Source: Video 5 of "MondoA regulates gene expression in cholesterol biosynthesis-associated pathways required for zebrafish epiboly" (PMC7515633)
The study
The authors examine what the glucose-sensing transcription factor MondoA does in early zebrafish embryos. They block its production by injecting a morpholino (an antisense oligonucleotide) against mondoa and follow epiboly, the spreading of the blastoderm (the cap of cells) over the yolk cell.

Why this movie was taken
It is part of the description of cell behaviour in mondoa morphants; Video 6 is the control counterpart. It shows the blastoderm edge of one live mondoa morphant, Tg(h2afva:h2afva-GFP), in which GFP-tagged histone labels cell nuclei (grey/white). Single panel, lateral view, animal pole on top, light sheet microscopy (DSLM). The coloured line is the path of one cell, from automated nucleus tracking; its colour runs from red to yellow with time. Imaged at 26 °C, 1.0 min between frames. The printed clock runs from 9.01 to 11.51 h at 26 °C; a second label gives 7.50 to 9.59 hpf (probably the equivalent standard stage; not explained). The file has about twice as many frames as distinct images. Scale bar 20 µm.

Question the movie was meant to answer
How does an individual cell at the blastoderm edge move over time in a mondoa morphant?

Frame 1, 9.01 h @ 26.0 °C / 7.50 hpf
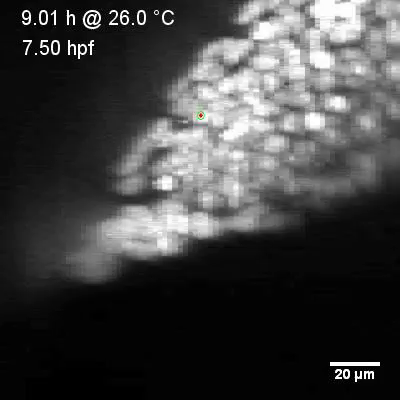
The blastoderm of this zebrafish embryo is partway through spreading from the animal pole over the yolk cell. Three layers normally cooperate in epiboly: the enveloping layer, a thin epithelium anchored at its rim to the yolk; deep cells, which intercalate and thin the cap; and the yolk syncytial layer, whose actomyosin and microtubules help draw the margin vegetally. In normal gastrulae, marginal mesendoderm cells also turn inward and then migrate animalward, so a cell near the edge need not simply follow the margin.

The mondoa morpholino should leave MondoA, a sugar-responsive transcriptional activator, in short supply, and the track will show how one marginal cell moves under that condition.

Histone-GFP marks chromatin only, so the yolk is dark and membranes and cytoskeleton are unseen. Nuclei are crowded into a thick mass that ends at a sloping vegetal margin, with uncovered yolk beyond. Along this margin a brighter band is partly set off from the deep mass by a dark gap. It probably holds yolk syncytial nuclei, perhaps mixed with leading blastoderm cells: in another morphant from this study, flattened nuclei bunch along the deep-cell edge at a similar stage. The label itself cannot separate them. The followed cell starts roughly 45 µm behind the margin, among deep-looking neighbours. Normal embryos at about 7.5 hpf are near 70% epiboly, but this cropped view cannot establish a delay.

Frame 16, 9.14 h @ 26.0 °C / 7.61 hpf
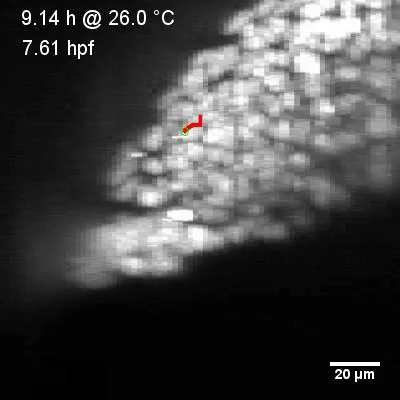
The followed cell moves vegetally, toward the uncovered yolk, and also toward the outer contour. It covers about 9 µm net in 8 min, or roughly 1 µm/min. Its neighbours travel with it: a bright nucleus between it and the margin is displaced by almost the same amount in the same direction, and the margin itself advances roughly 4–7 µm. The cell is therefore probably being carried with the spreading blastoderm rather than migrating independently, although some whole-embryo drift could add to this. The right-angled start of the track may reflect coarse localisation of the nucleus, not a real turn.

Epiboly is thus still progressing in this morphant, and the cell shows no animalward return that would suggest it has internalised. The gap behind the marginal band persists. Within it, a compact, very bright chromatin mass becomes prominent from about 9.06 h, possibly a dividing cell's condensed chromosomes, though a nucleus moving into view would look similar.

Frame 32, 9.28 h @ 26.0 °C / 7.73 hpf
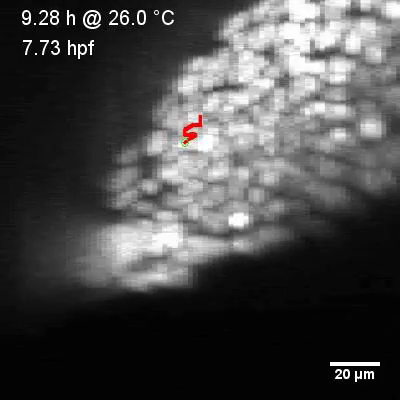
The blastoderm keeps spreading, and the followed cell still advances with it, but less directly. It gains only about 4 µm vegetally in 8 min, near 0.5 µm/min, roughly half its earlier pace and similar to the margin's 4–5 µm advance. Around 9.2 h it swings some 4 µm inward and then back, so its earlier outward drift has not continued. That detour could be real jostling as deep cells exchange neighbours, but it is less than one nuclear width, and the tracker may have wavered between crowded nuclei. There is still no animalward return.

Some neighbours are probably dividing. The compact chromatin behind the marginal band stays bar-like, resembling a metaphase plate, then looks like two close pieces at 9.21 h. That suggests anaphase, though resolution is too coarse to confirm it, and the signal then blends into the band. By 9.28 h another compact, bright mass appears just behind the margin, possibly another cell condensing its chromosomes.

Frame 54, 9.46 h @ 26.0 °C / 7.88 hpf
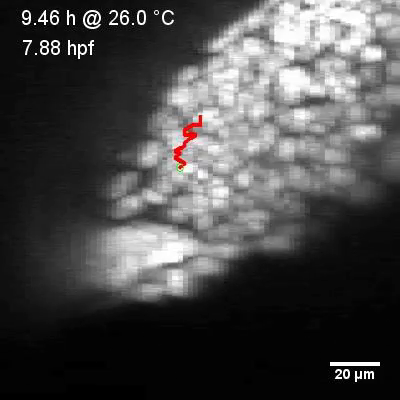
The followed cell keeps heading vegetally and now gains on the margin. It advances about 10 µm in 11 min, back near 1 µm/min, while the margin gains only some 4–5 µm and the nuclei between it and the outer contour about 3–5 µm. This weakens the earlier idea of purely passive carriage, because whole-embryo drift would move all of them equally. The cell is probably also shifting among its neighbours, as when deep cells intercalate or approach the margin. Its outward slant reverses around 9.36–9.43 h into another inward swing of about 4 µm, which may again be jostling or tracker wander in this crowded tissue. Nothing yet suggests animalward migration after internalisation.

The compact chromatin just behind the margin is gone by 9.31 h without resolving into two daughters, so division there remains unconfirmed; leaving the imaged plane would look the same. The bright marginal band stays at the advancing edge, still set apart by the dark gap.

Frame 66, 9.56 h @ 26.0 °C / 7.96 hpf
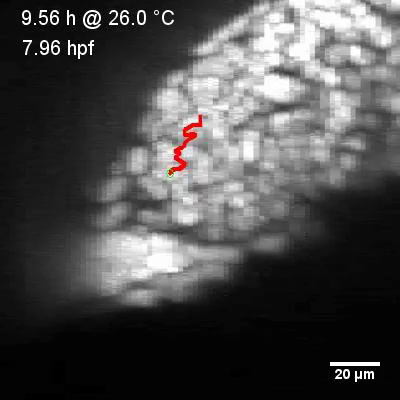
The followed cell now moves mainly with the tissue around it, so its recent gain on the margin has paused. In 6 min it shifts about 4 µm outward and 2 µm vegetally, roughly 0.7 µm/min. Nuclei nearer the outer surface, a large bright chromatin mass deeper in the blastoderm and the marginal band shift in a similar direction by about 4–7 µm. Most of this step is therefore shared, either from coherent spreading or from whole-embryo drift or rotation; drift is plausible because the outer contour shifts too. The interval gives little evidence of active migration or neighbour exchange by this cell, and still no animalward return.

Deeper, near the yolk side, a compact bar-like nucleus brightens and then fades, with another bright nucleus alongside it. Mitosis could do this, but the second nucleus may simply be a neighbour, since no single mass is seen to split. The marginal band remains set apart by its dark gap.

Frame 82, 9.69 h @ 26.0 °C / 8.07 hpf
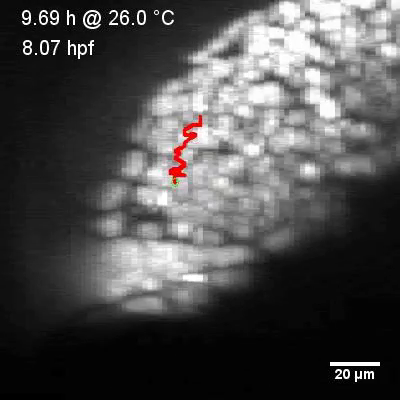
The followed cell stalls for most of this interval while the tissue around it creeps on. For about 6 min it swings inward and back across the margin's direction of travel by up to about 6 µm, then steps about 3 µm vegetally after 9.66 h. Its net gain, about 4 µm in 8 min, matches the 3–5 µm advance of its surroundings, the outer nuclei and the margin, so epiboly or drift explains it without directed migration. The sideways shuttling could be jostling among packed deep cells, but the image is sampled only about every 2 µm in that direction, so tracker wander is a strong alternative. The cell still does not return animalward.

Within the marginal band, one nucleus forms a thin, very bright bar by 9.59 h and keeps that form to 9.69 h while moving vegetally with the edge. It resembles a metaphase plate lying parallel to the margin, but no split appears; a flattened nucleus seen edge-on is the alternative. Because yolk syncytial nuclei normally stop dividing before epiboly, a confirmed mitosis would mean the band includes blastoderm cells.

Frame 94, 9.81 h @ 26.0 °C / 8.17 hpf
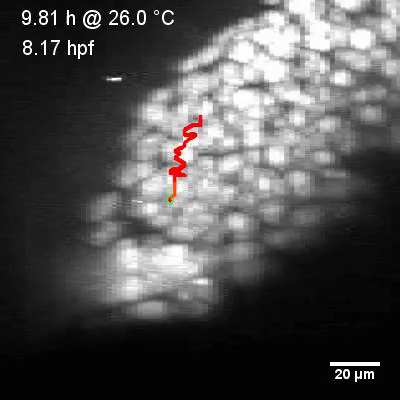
The followed cell leaves its stall and heads almost straight for the margin, covering about 7 µm vegetally and 2 µm outward in 7 min, again near 1 µm/min. Most of that advance comes before about 9.78 h. The margin gains only about 2 µm and the nuclei around the cell and nearer the surface some 4–5 µm, so the cell gains on both and closes on the marginal band. As at 9.28–9.46 h, shared drift cannot explain all of this. The cell is probably slipping between neighbours, by active migration or as the deep layer rearranges; nuclei alone cannot show protrusions. It makes no animalward turn, so internalisation followed by animalward migration remains unsupported.

Within the band, the bar-like nucleus drops from view near 9.77 h, and a shorter, dimmer bar lies at almost the same place by 9.81 h, still unsplit. If both are one nucleus, about 13 min in this form weakens the metaphase reading and makes a flattened nucleus seen edge-on more likely, although mitotic delay is not excluded. The band now resolves into separate bright clumps, perhaps as nuclei spread or shift through the imaged plane.

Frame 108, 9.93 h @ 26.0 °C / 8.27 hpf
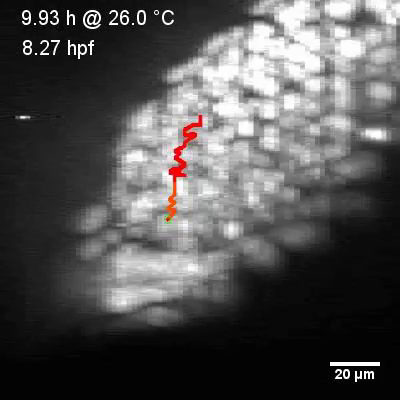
The followed cell keeps heading for the margin, but most of this advance is now shared. It gains about 8 µm vegetally in 7 min, near 1 µm/min, mainly in two steps around 9.86 and 9.93 h, with sideways wobble of about 3 µm. Meanwhile the isolated outer nuclei and the brightest part of the marginal band descend about 5 µm and shift outward by a similar amount. Tissue spreading, or drift, thus explains much of the step; the remaining few micrometres suggest continued slippage among neighbours. The cell has descended about 40 µm over 55 min and has made no sustained animalward return.

The marginal band's clumps merge again into streaks parallel to the edge, so their earlier separation was probably transient and not nuclear spreading. A bar-like nucleus in the band brightens again near 9.90 h and fades by 9.93 h without splitting, which fits a flattened nucleus tilting or crossing the imaged plane better than a metaphase plate.

At the blastoderm's yolk-side face, an intensely bright body appears at 9.83 h, peaks near 9.88 h and shrinks to a bar. Condensed chromatin of a dividing or dying cell is possible, but without a visible split, a yolk syncytial nucleus or a fluorescent particle entering the plane remains equally plausible.

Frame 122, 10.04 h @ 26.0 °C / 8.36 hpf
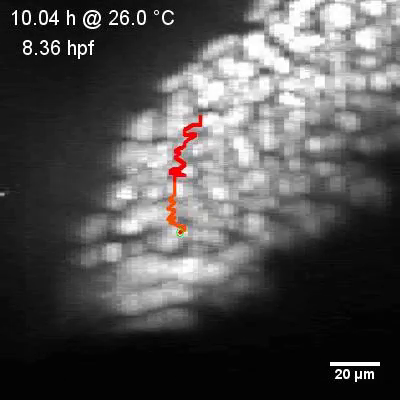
The followed cell changes course. It first creeps vegetally, then from about 9.99 h slants inward, away from the outer contour. By 10.04 h it lies about 5 µm deeper and 5 µm further vegetal, near 1 µm/min overall, after a brief swing nearly 7 µm inward. The isolated outer nuclei descend only about 3–4 µm without a matching inward shift, and the marginal band advances perhaps 1 µm, so shared drift explains little of the turn.

The cell now sits within about 15 µm of the band, where the dark gap is narrowing and partly filled. It may be slipping deeper between neighbours or beginning to internalise, as marginal cells do in normal gastrulae. However, the inward shift is only about one nuclear width, a tracker jump to a neighbour could mimic it, and no animalward movement follows.

The intensely bright body at the yolk-side face fades by about 9.98 h without identifiable daughters, leaving division there unsupported.

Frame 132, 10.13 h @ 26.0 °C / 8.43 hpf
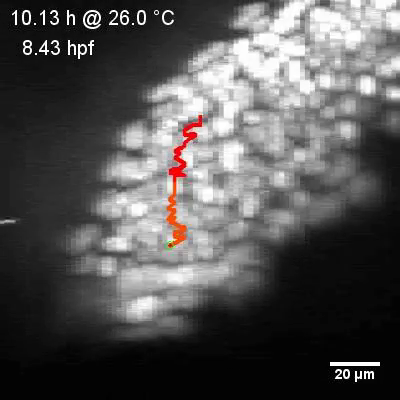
The followed cell moves about 5 µm vegetally and 4 µm outward in roughly 5 min, and most of this is shared with the tissue. Outer nuclei descend about 5 µm while shifting 2–5 µm outward, and the marginal band moves about 4 µm both ways, so the cell closes little, if at all, on the band. Coherent spreading combined with embryo drift or rotation is the simplest explanation. Most of the outward shift comes in a jump after 10.11 h, following a short inward swing that may be tracker wander.

The inward turn seen by 10.04 h therefore did not develop into internalisation, nor was it clearly reversed relative to neighbours. Two bright, slightly deeper nuclei move outward similarly but descend only 1–2 µm. Deep cells may be slipping past outer ones, although rotation would also produce this gradient.

Near the vegetal edge, one chromatin mass becomes compact and bright, through condensation or entry into the plane; it does not split.

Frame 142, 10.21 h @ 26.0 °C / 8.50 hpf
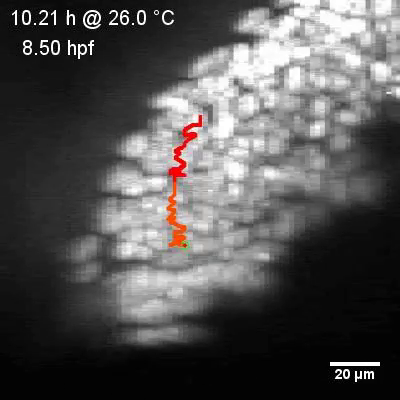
The followed cell stops advancing and slips inward, away from the outer contour, while the tissue around it keeps spreading. It ends about 6 µm deeper with almost no net vegetal gain in 5 min. It swings inward and about 2 µm animalward first, hovers, then takes another inward step after 10.19 h. Meanwhile the outer nuclei descend some 3–4 µm with little inward shift and the margin advances about 2–3 µm, so the cell falls slightly behind them. Shared drift does not explain this; deep-cell rearrangement or early internalisation could, but so could the tracker jumping between crowded nuclei. The outward move by 10.13 h is largely undone, and without sustained animalward movement internalisation remains unproven.

The compact chromatin near the vegetal edge blurs into broader signal without identifiable daughters. Deeper, toward the yolk, another chromatin mass forms a bright bar that reorients and becomes compact by 10.21 h. It may be a metaphase plate turning, though no separation of chromatids is resolved. At the extreme edge, a thin strip stands out more clearly from the band, possibly yolk syncytial nuclei or leading cells.

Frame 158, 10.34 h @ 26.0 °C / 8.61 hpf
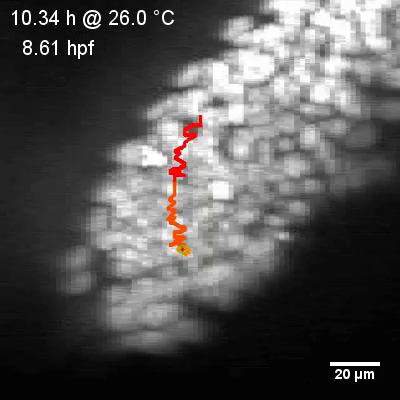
The followed cell nearly halts while the tissue around it keeps spreading. It creeps about 3 µm vegetally by 10.28 h, then loops in place, ending only some 2 µm from its start after about 8 min. Meanwhile the isolated outer nuclei travel about 4 µm vegetally and 3–4 µm outward, and the margin moves about 3 µm both ways. The cell thus lags behind its surroundings and becomes slightly deeper relative to them, so its inward slip by 10.21 h is not undone. Neighbour exchange or early internalisation could explain this, but its small loops are within likely tracker error and still no animalward migration follows.

Not all deep cells slow: a compact, very bright chromatin mass advances roughly 8 µm vegetally and 6 µm outward. It passes from elongated to blocky without splitting, so mitosis is possible but unconfirmed. Another at the yolk-side face brightens from 10.28 h and fades by 10.34 h without visible daughters. The gap behind the marginal band becomes patchier, perhaps as nuclei move into it.

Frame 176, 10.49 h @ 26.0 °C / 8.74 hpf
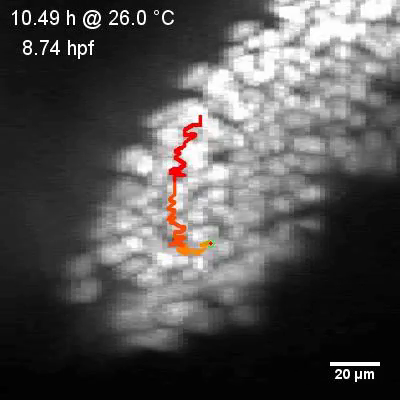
The followed cell now turns decisively inward. It moves about 11 µm away from the outer contour in 9 min, roughly 1.2 µm/min, more than half of that by 10.41 h. It then bends slightly animalward, ending about 3 µm back despite a brief reversal near 10.46 h. The nuclei around it shift inward by only 2–3 µm, so shared drift explains little of this turn. Bright nuclei now lie on the cell's vegetal side, suggesting that it is moving among its neighbours.

The vegetal edge, which had been advancing, now holds its position, while nuclei near the outer surface still descend 2–5 µm. Cells thus keep arriving behind an edge that has stopped, and turning inward is one way the tissue could accommodate them. An edge that stays put also fits slowed epiboly, though embryo drift could mask a small advance.

This is the strongest sign yet of internalisation, the inward movement by which marginal cells in normal gastrulae form mesendoderm. It makes the inward slip at 10.21–10.34 h more likely to have been its start. The stepwise path argues against a single tracker jump, though gradual transfer between crowded nuclei is not excluded. The animalward gain is still too small to show post-internalisation migration.

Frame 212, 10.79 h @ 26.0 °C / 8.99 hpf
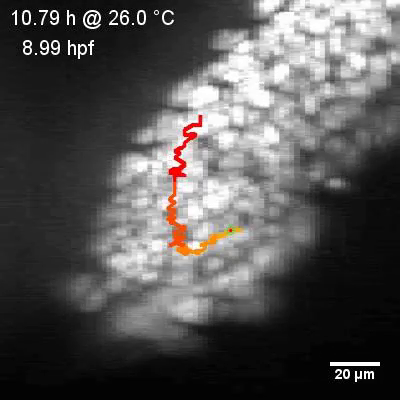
The followed cell keeps its reversed course, moving deeper and back toward the animal pole. In 18 min it goes about 8 µm further inward and 6 µm animalward, near 0.5 µm/min, half its previous pace and slowest at about 10.54–10.64 h. Because the blastoderm slopes, much of this runs back along the tissue. A further 5 µm inward excursion after 10.74 h is undone by 10.79 h and may be tracker wander.

The blastoderm now carries two opposite streams. Nuclei near the outer surface descend 6–10 µm, slowing to 2–4 µm for an isolated one at the margin, while nuclei around the followed cell rise some 2–4 µm. The cell itself lies roughly 9 µm animalward of its lowest point. Whole-embryo translation cannot give opposite directions, so internalisation with early animalward migration becomes the best reading. Rotation could supply part of the shear, and gradual tracker transfer remains possible. Such movement would mean that this step can still occur in the morphant.

The vegetal edge does not advance and draws back about 3–4 µm. Outer cells are therefore running toward a stationary edge, which fits stalled epiboly with continuing inward movement; opposing embryo drift is the alternative.

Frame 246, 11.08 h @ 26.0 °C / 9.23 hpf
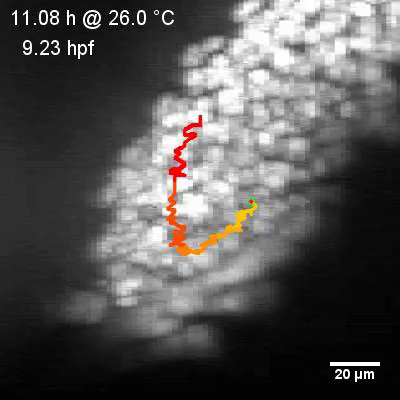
The followed cell now migrates clearly toward the animal pole, as internalised mesendoderm does in normal gastrulae (PMC9473572). In about 17 min it climbs 11 µm and shifts 8 µm inward, near 0.8 µm/min and faster than in the previous interval. It alternates between mainly inward shifts and animalward steps of about 5 µm each, though its fine zigzags may be tracker wander. It has regained some 20 µm from its lowest point, over a third of its vegetal descent. It now lies about 50 µm beneath the outer surface, scarcely deeper than before, so it is travelling along the blastoderm's inner side and no longer sinking.

Nuclei around it climb some 4–8 µm too, so part of its gain probably belongs to a deep layer moving together. Nuclei near the outer surface instead stream 8–11 µm vegetally, and also outward. Opposite streams strengthen the internalisation reading and rule out simple translation; rotation or gradual tracker transfer remains possible.

The vegetal edge itself stays within about 2 µm. The outer cells' descent is thus not spreading the blastoderm further here, consistent with stalled epiboly while cells still internalise, unless embryo drift hides an advance. Nuclei alone cannot reveal the cell's fate or what drives it.

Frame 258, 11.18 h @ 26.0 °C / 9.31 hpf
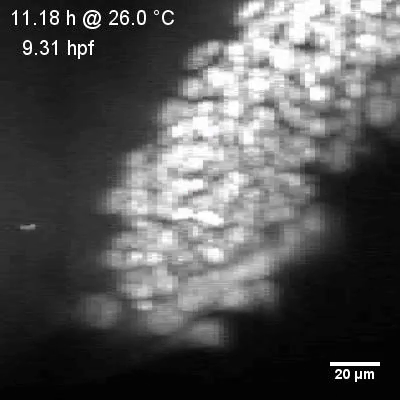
The followed cell makes its fastest animalward run yet, as internalised mesendoderm does in normal gastrulae. By 11.14 h it has climbed about 9 µm and shifted 4 µm inward, roughly 2.5 µm/min over 4 min, about three times its previous pace. The tissue around it barely climbs over the same minutes, and the outer nuclei still creep 2–4 µm vegetally by 11.18 h. The run therefore belongs to the cell, slipping past its neighbours, or to the tracker passing from one crowded nucleus to the next. The cell has now regained some 30 µm, over half its vegetal descent.

The path is not drawn at 11.16–11.18 h, as in earlier brief gaps near 10.23 and 10.36 h. Its absence says nothing about the cell's fate, and nothing shows that it divided or died.

Near the earlier path, a blocky chromatin mass becomes bar-like and then appears as two adjoining streaks. Mitosis could do this, but neighbouring nuclei passing through the plane would look similar.

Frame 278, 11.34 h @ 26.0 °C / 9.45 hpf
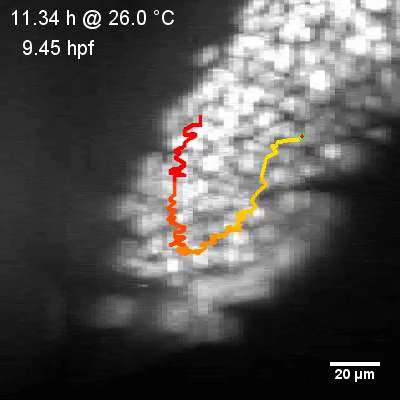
The followed cell keeps migrating toward the animal pole along the blastoderm's yolk-facing side. When its path is drawn again at 11.19 h, it lies nearly 10 µm animalward of its last drawn position, at 11.14 h, a pace of about 3 µm/min. By 11.34 h it has climbed a further 8 µm and shifted some 14 µm inward, nearly 2 µm/min. The animalward part comes first, about 5 µm by 11.23 h; after 11.28 h the cell turns mostly inward. Its distance beneath the sloping outer surface stays near 45–50 µm, so this inward run is mostly travel along the layer and not sinking.

Nuclei around it climb only some 3–5 µm after 11.19 h, with little inward shift. Either the cell outpaces its neighbours or tracking passes between crowded nuclei. It has now regained some 45 µm, over four-fifths of its vegetal descent, and lies roughly 30 µm further beneath the outer surface than at the start.

The vegetal edge still does not advance. The outer part of the deep mass withdraws several micrometres animalward, while an isolated outer nucleus shifts inward by about 6 µm without climbing. A dark gap opens between them, as if deep cells lag behind the enveloping or yolk syncytial layer, although rotation or a changing plane could contribute.

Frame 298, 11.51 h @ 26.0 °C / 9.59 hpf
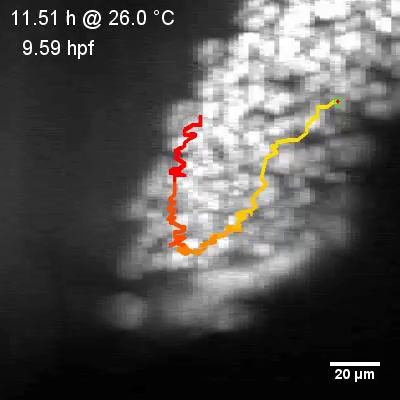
The followed cell completes its return, still migrating animalward beneath the outer layers as internalised mesendoderm does in normal gastrulae. It climbs about 13 µm and shifts 15 µm inward in 10 min, near 2 µm/min. Most of the climb comes by 11.43 h, and then the path turns mainly inward. Because the blastoderm slopes, this runs along its yolk-facing side, and the cell stays close to 50 µm beneath the outer surface. Nuclei around it move the same way, about 7 µm animalward and 5 µm inward, so roughly half the step is shared through layer movement, drift or rotation. The rest is probably movement among neighbours, if tracking held.

The vegetal edge retreats about 4 µm. An isolated outer nucleus, probably of the enveloping or yolk syncytial layer, keeps its level well ahead of the deep mass, with a clear dark gap between. The deep cells are thus not spreading further here.

The cell ends about 5 µm animalward of its start and about 35 µm further beneath the outer surface. If tracking held, this morphant cell descended with the blastoderm, internalised and migrated back although the edge ahead of it had stopped. One track cannot show whether its timing or speed is normal; that needs the control.

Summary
In zebrafish epiboly, the enveloping layer, deep cells and yolk syncytial layer normally spread the blastoderm over the yolk, while marginal mesendoderm cells turn inward and migrate back toward the animal pole. This mondoa morphant, which should lack MondoA, shows one deep-looking cell follow such a route. From 9.01 to about 10.3 h the cell moves roughly 55 µm vegetally at about 0.7 µm/min, partly carried with its neighbours and partly gaining on the margin, which advances 25–30 µm by 10.13 h. The margin stops near 10.4 h and then draws back some 8 µm by 11.51 h. The cell stalls short of the marginal band at about the same time and turns inward. It then climbs along the blastoderm's yolk-facing side, slowly until 10.8 h and later at 2 µm/min or more. Until about 11.1 h the outer nuclei stream 1/2 µm/min or so vegetally, toward the stationary edge, while deep nuclei rise: opposite flows that fit continuing internalisation. By 11.51 h the cell lies about 5 µm animalward of its start and 35 µm further beneath the outer surface.

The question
The followed cell moves in a hook: toward the margin, inward, then back toward the animal pole. Internalisation as mesendoderm is the best reading. The frames at 9.56 and 10.13 h show the descent, those from 10.34 to 10.79 h the turn, and those from 11.08 to 11.51 h the return. The movie answers clearly for the shape of this path. It answers only partly for the cell's own motion: in the return its neighbours climb less than it does, so it either outpaces them or the tracker passes between crowded nuclei. The movie shows that such a path is possible in this morphant even after its margin has stopped advancing. The control cell of Video 6 makes a similar hook earlier, turning near 6.3–6.4 hpf against about 8.6 hpf here, descending at about 0.6 µm/min and then climbing some 50 µm. Cells internalise at many times during gastrulation, so one track from each cannot show a delay or a change in frequency.

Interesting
1. The margin stops while cells go on turning inward. In the whole-embryo movie of this study (Video 2), the morphant's deep-cell edge likewise stops after about 10.2–10.8 h, whereas the control goes on to cover the yolk, so the stall here is unlikely to be only local drift. Epiboly and internalisation may therefore be separable in morphants. Confidence is moderate. Tracking many cells and the yolk together would test it.

2. The deep mass and the bright marginal band are separated by a dark gap that is clear at 9.56 h, patchy after about 10.3 h and open again by 11.34–11.51 h, when an isolated outer nucleus lies ahead of the deep cells. The band probably holds crowded yolk syncytial nuclei: in another morphant (Video 7) flattened nuclei bunch at the deep-cell edge and later lie ahead of it. Deep cells may lag behind the yolk syncytial or enveloping layer; loss of aplnra also uncouples yolk syncytial nuclei from the blastoderm margin (PMC2783034). Confidence is low to moderate, since a changing optical plane could open a gap. Membrane and yolk syncytial markers would test it.

3. The cell returns faster than it descended, averaging about 1.2 µm/min after 10.5 h and accelerating late. It may begin directed migration only once free of the marginal crowd. Confidence is low because of possible tracker transfer and shared movement. Three-dimensional tracking of many cells, corrected for embryo motion, with a membrane label to show protrusions, would test it.

4. Some compact, bar-like nuclei persist or recur without visible division, one for 13 min or more from 9.59 h. Mitotic delay is possible, but flattened nuclei seen edge-on are likelier. Confidence is low. Phospho-histone H3 staining, or faster imaging with a spindle marker, would distinguish these.

